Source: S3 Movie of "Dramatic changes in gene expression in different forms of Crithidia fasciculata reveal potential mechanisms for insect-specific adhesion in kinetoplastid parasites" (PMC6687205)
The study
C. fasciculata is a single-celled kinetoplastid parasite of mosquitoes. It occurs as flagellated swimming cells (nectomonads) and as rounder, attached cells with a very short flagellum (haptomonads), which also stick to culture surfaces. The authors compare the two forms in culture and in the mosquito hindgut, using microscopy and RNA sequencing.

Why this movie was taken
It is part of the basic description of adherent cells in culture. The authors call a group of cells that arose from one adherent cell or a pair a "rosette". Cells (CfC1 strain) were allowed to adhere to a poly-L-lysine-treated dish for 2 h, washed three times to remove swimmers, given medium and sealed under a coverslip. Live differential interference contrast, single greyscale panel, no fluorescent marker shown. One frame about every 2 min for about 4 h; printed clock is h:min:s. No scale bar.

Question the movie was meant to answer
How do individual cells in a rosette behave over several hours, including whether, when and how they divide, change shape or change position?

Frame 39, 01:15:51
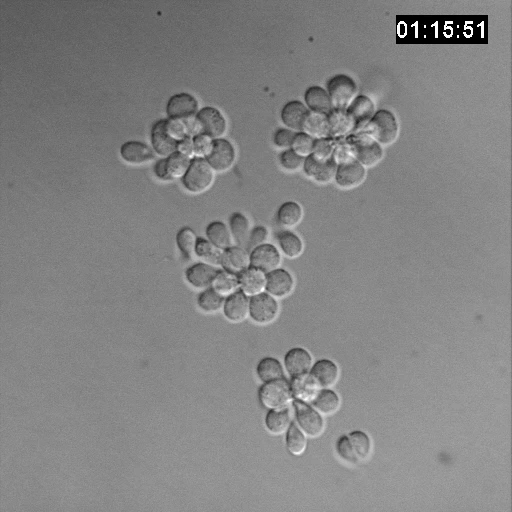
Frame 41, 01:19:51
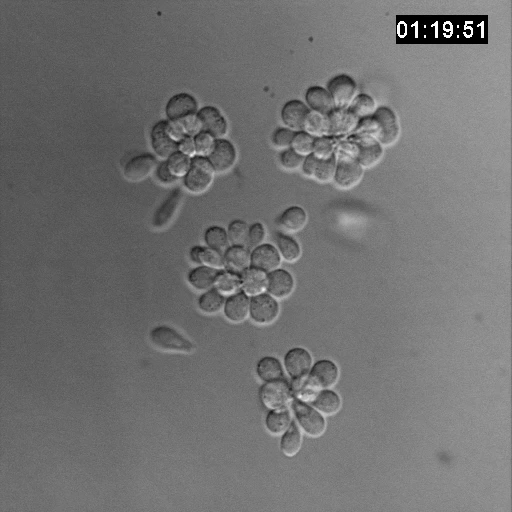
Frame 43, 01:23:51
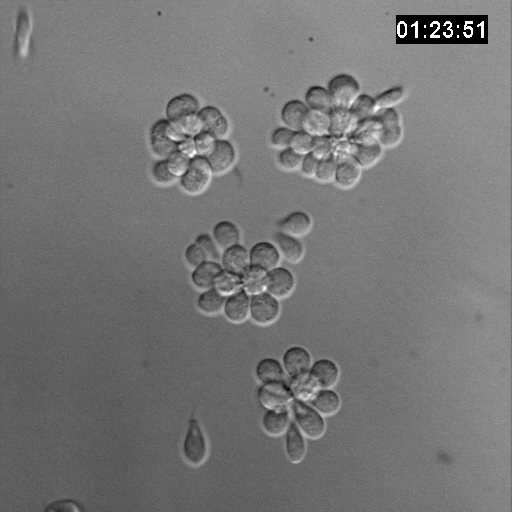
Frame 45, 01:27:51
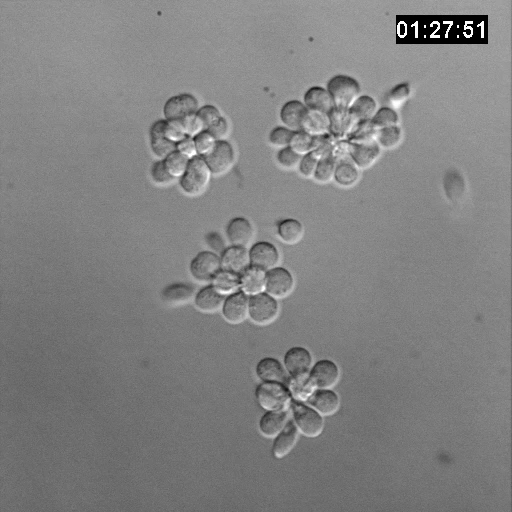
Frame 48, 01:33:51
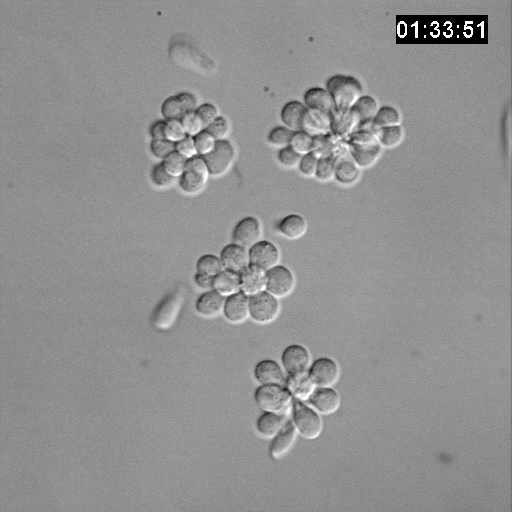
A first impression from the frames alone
Rosettes change from domed two-tier clusters of round cells into flat single-tier rings of slim cells. Seen: early frames show large round cells with raised granular cells over the centre. The raised cells become lobed or divide (about frames 35-63), and by about frame 78 the upper rosettes are radial petals converging on one small centre. At the end most petals look narrower than the cells at the start. Inference: daughters of the raised tier may drop into the ring as places empty, while divisions outpace growth or cells move partway toward the swimmer shape without releasing. This collective remodelling is more than a run of single divisions and is not explained by the background.

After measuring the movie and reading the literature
Attached parasite clusters turn slimmer after dividing
Over four hours, three of four clusters of attached mosquito parasites changed from round cells to narrower petal-shaped ones after a run of divisions, but most of this may be ordinary post-division shrinkage plus cells leaving to swim, which the authors already describe, and part of the apparent flattening is a focus effect.

Two things come first. Volume, tilt and cell fate could not be tested from one focal plane without a marker, and a control measurement went against a special whole-rosette effect.

Cells in three of four rosettes become narrower at their outer ends: radius of curvature falls by about 30% (20.5 to 14.6, 17.7 to 12.4 and 16.5 to 11.9 px). The bottom rosette falls by 10%, after rising to 19.4 px midway. The finding therefore does not hold for all four.

How unusual is this? In S1, a rosette measured in the same way narrows from 18.5 to 14.2 px after a division round and recovers to 17.6 about two hours later. The late upper-left value is no lower than that. The upper-right and middle rosettes go lower, near 12 px, but the movie ends before a comparable recovery time has passed. Ordinary shrinkage at division is therefore about as likely as a lasting swimmer-bound state. None of three rosettes measured in S1 and S2 shows a lasting change.

The move from two tiers to one is partly focus. The upper-right rosette looks like radial petals in frames 1-3 and domed in frame 4, with no time for cells to move; the authors' two-plane images show the same. Two bright bodies remain above the upper-left centre at the end. The middle rosette does show a single small centre in frames 98-112, though two bodies at frame 121.

Divisions are plainly seen in raised and ring cells. Four sister pairs were followed to release, and in all four the daughters elongated before leaving. They left about 2-6, 10, 16-20 and 52-56 minutes apart. In the last pair the upper sister filled the lower one's place before leaving, the only such case followed.

The source paper reports elongation before release, citing this movie, and Fig 3B pictures the middle rosette turning slim. Its phrase 'almost simultaneously' fits one or two of the four pairs. Beyond that, what remains new is a measured narrowing in one field. PMC11520290 repeats the two-fates rule without such an observation in the passages read. I rate this a modest extension of known behaviour. Z-stacks, a flagellar marker and two more hours of imaging would settle it.

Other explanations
1. Ordinary size reduction after near-synchronous division, with later re-rounding. For: S1 rosette dips 18.5 to 14.2 px and recovers; the bottom rosette also falls after its peak. Against: upper-right and middle go lower (about 12 px), and the upper-left is still slim 80 min after reaching its low, with no upward trend. About 40%, level with the lasting swimmer-bound reading.
2. Focus or tilt. For: the look changes between frames 3 and 4, two-plane images in Fig 2B-C, bright fringe fades late, strict-threshold radii shift with focus. Against as sole cause: the bottom rosette in the same field keeps fringe and round ends. Sole cause about 10%; contributor about 85%. Specks look fixed to the optics and cannot test it.
3. Medium exhaustion or stress. For: stationary swimmers are less round and longer (PMC11520290). Against: one rosette stays round; S1 and S2 stay round for 25 h. About 10%, untested.
4. Illumination or splice: dips near frames 38-48 and 113-119, but slimming is clear in normally lit frames 90-110. Under 2%.

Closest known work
Nearest: PMC6687205 (source, opened in passages). Same: post-division elongation and release, same movie, same rosette pictured. Differs: no measurement and no mention of a whole-rosette change. Release times: of 4 sister pairs followed here, one left within about 2-6 min (middle, frames 66-69), one about 10 min apart (middle, frames 55-61), one about 16-20 min apart (middle, frames 98-110), one about 52-56 min apart (upper-left, frames 65-92). So 'almost simultaneously' fits one or two of four. What is left as new is that spread and the measured narrowing, both small. PMC11520290 (opened in passages): repeats the two-fates rule and describes rounding on attachment, the reverse change. PMC10195081 (opened in passages): Leishmania cells shorten and widen on attachment; some partly detached cells may be reverting. PMC9229786, PMC10919850: abstracts only.

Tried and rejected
My earlier statement that S1 daughters re-round within about an hour was too fast: the fine time course gives about 2 h, which weakens the case against ordinary shrinkage. Frame registration gave a false shift and was not used. Centre brightness as a measure of the raised tier was too focus-dependent. Specks as focus reference: not usable. Lobe width was biased by missed clefts. 'All four rosettes' rejected. Searches for starvation slimming or reversion of attached cells found nothing closer.

